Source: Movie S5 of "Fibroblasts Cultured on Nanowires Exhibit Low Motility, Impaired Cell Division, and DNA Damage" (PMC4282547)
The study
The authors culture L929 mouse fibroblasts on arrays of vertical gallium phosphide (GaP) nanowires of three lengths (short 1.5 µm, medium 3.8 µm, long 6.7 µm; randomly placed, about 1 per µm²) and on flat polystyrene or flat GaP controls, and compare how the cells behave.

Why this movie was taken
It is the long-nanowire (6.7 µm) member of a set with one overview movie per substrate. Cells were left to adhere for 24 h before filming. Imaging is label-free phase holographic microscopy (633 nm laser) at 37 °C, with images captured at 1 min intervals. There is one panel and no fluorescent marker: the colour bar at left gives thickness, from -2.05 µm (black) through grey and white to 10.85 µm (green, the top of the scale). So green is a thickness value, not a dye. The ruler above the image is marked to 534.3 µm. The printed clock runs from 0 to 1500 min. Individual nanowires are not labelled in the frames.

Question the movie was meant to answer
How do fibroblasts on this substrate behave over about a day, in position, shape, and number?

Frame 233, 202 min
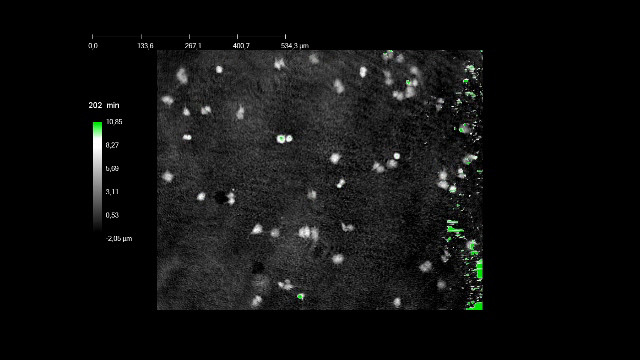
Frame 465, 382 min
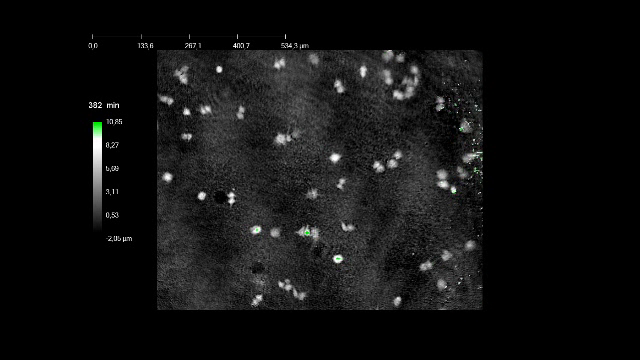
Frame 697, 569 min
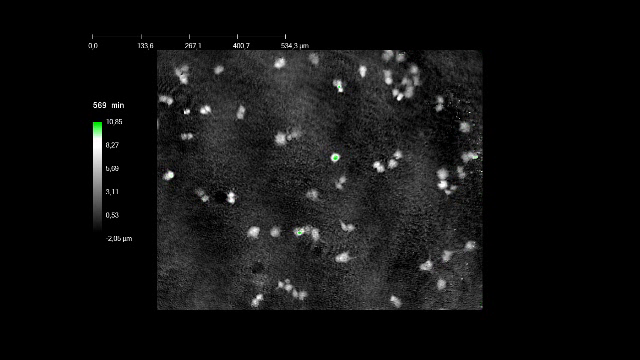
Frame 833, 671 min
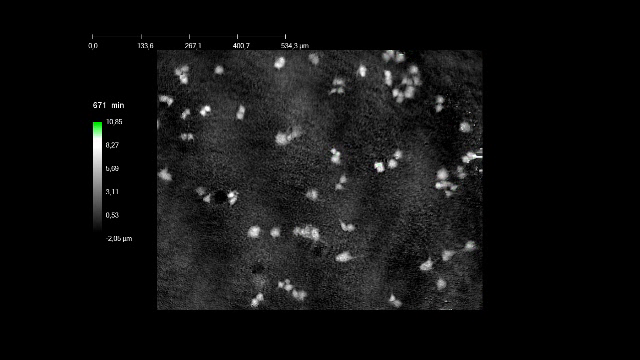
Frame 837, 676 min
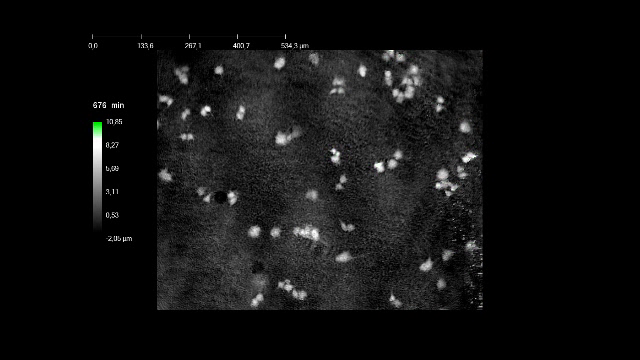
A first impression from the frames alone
Another cell appears to fail cytokinesis twice, about 16 h apart, so failure may be a property of the cell or its site. Frames: this cell was two-lobed at about 79-122 min and then one low body. It stayed in place, rounded again by about 1038 min, broke into several lobes near 1063 min, and from about 1145 to 1500 min is mainly one low, elongated body. The summary does not list it as a repeat. The cell to its left shows the same sequence (lobed 333-351, rejoined, giant sphere near 1373, rejoined 1432), and the compact upper-left cell may too. Knowledge: tetraploid cells with extra centrosomes often divide abnormally. Inference: recurrence could come from inherited extra centrosomes or from wires that always cross the furrow at that spot. Overlapping daughters remain possible.

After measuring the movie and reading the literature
Same cell fails to divide twice on nanowires
On long nanowires, two neighbouring fibroblasts each start to split, close back into one body, grow, round up again about 17 hours later as one much larger ball, break into lobes and seem to close up once more, though only the first failure is well tested.

What cannot be tested comes first. There is no nuclear or membrane marker, no third mitosis and no view of the wires, so the second failure is apparent and its cause is open.

The pixels match the first reader's account. Cell B is two-lobed at 79-122 min, then one low body. It rounds again as one sphere at 1024-1066, breaks into three or four lobes at 1069-1091, is one body by 1108 and stays so. Its left neighbour, A, lobes at 327-351, rejoins, becomes a giant sphere at 1352-1384, lobes and rejoins by 1432, with a thin sheet beside it that may be a daughter.

Did the first divisions really fail? Summed thickness stays level through B's first event and is 1.7-fold higher at the second sphere, but two overlapping cells would look alike. The better test is how the body rounds next. B, A, an upper-left cell and the paper's own white-arrow cell each round as one compact sphere with 0-2% of the thickness outside it. A body at the left edge that looked single for 12 h kept 32% outside. This measure is imperfect: it missed a site where two halves visibly round in turn, which only footprint (about 820 um2, against 571-575 for B and upper-left at slightly lower volume) and the eye reveal. First failure is therefore strongly supported in four cells.

Of those four, two re-merged again in appearance (B and A), one divided into four according to the paper, and one had no time to resolve. Among 13 isolated first mitoses judged by eye, six re-merged, one only seemed to, and six separated. So failing twice needs no memory in the cell or its site. Larger spheres often gave more lobes, as extra poles would predict, but the upper-left cell gave two lobes both times.

Samples from polystyrene and short wires showed no clear re-merging; the flat GaP sample held few mitoses and tells little; medium wires showed an apparent single failure and no clean repeat. These short windows could not have caught a 16 h repeat.

The source paper reports aborted divisions, one cell that aborts then splits into four, and a nine-nucleus cell, but not a cell failing twice on film. Asbestos work already measured repeat failure, 32-44% in next bipolar mitoses against 29-30% at first, and re-fusion after multipolar division. What remains new is an example on fixed wires: sound, expected and modest.

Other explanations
1. Overlapping daughters. Real at 1 site that looked fused (x170 y174, 32% outside the sphere). Unlikely for the first events of B, A, upper-left and W. Open for the second events: 0.3 for B, 0.4 for A because of the thin sheet.

2. No memory: every mitosis on long wires fails often. Of 13 isolated first mitoses that I judged by eye, 6 re-merged (B, A, W, upper-left, x313 y195, x338 y260), 1 looked re-merged but was not (x170), and 6 separated (x241, x186, x341, x200, yellow-arrow cell, red-arrow cell into three). Two of three resolved second rounds is not distinguishable from that. Probability that no memory is needed: 0.55.

3. Site effect. Untestable: cells do not move and wires are not visible. B and A are neighbours, so a shared patch is possible.

4. Fusion of two cells. Unlikely for B: one sphere enters and volume does not jump.

5. Phase or display artefact. Distorts single frames; cannot make hours-long re-merging. Below 0.03.

6. Dying or blebbing cell. Against: B grows for 15 h and rounds again.

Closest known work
NEAREST, opened: PMC5355243 (passages). Live imaging of human cells with asbestos: binucleated daughters from 28.6% and 30.0% of first-round mitoses; binucleated cells failed again in 32.4% and 44.4% of next bipolar mitoses. Same: fibre obstacle, same lineage failing twice, with rates and nuclei. Differs: loose fibres, human cells. Left as new here: an instance on fixed vertical wires, in place, with volume.

PMC4891019 (passages opened): chrysotile; about 20% of mitoses regress; multinucleated cells enter multipolar mitoses with 2-4 daughters that often fuse again. Same lobed-then-rejoined course.

PMC6721694 (passages opened): heat-stressed cells made by cytokinesis failure divide multipolarly more often than bipolarly. Different stress.

PMC4282547 (source, opened): single abortions, one then dividing into four.

Abstract openings only: PMC3208627, PMC9581214, PMC3541134, PMC4160194. Five searches gave no other nanowire case; a limited search.

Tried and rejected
Second- versus first-round rate: too few (2 of 3 resolved against 6 of 13). Volume alone to tell one cell from two: rejected, overlap conserves volume. Residual-outside-the-sphere measure: catches x170 but misses the visible case x241, so used only with eye inspection and footprint. S4 x215 y227 as a repeat: rejected, its first mitosis gave two unequal bodies. S4 x282 y253: apparent failure, no second mitosis. x338 y260 and x313 y195: apparent single failures, no second mitosis, so never tested by re-rounding. Automatic green-blob detection: many hits in S2 are not mitoses.

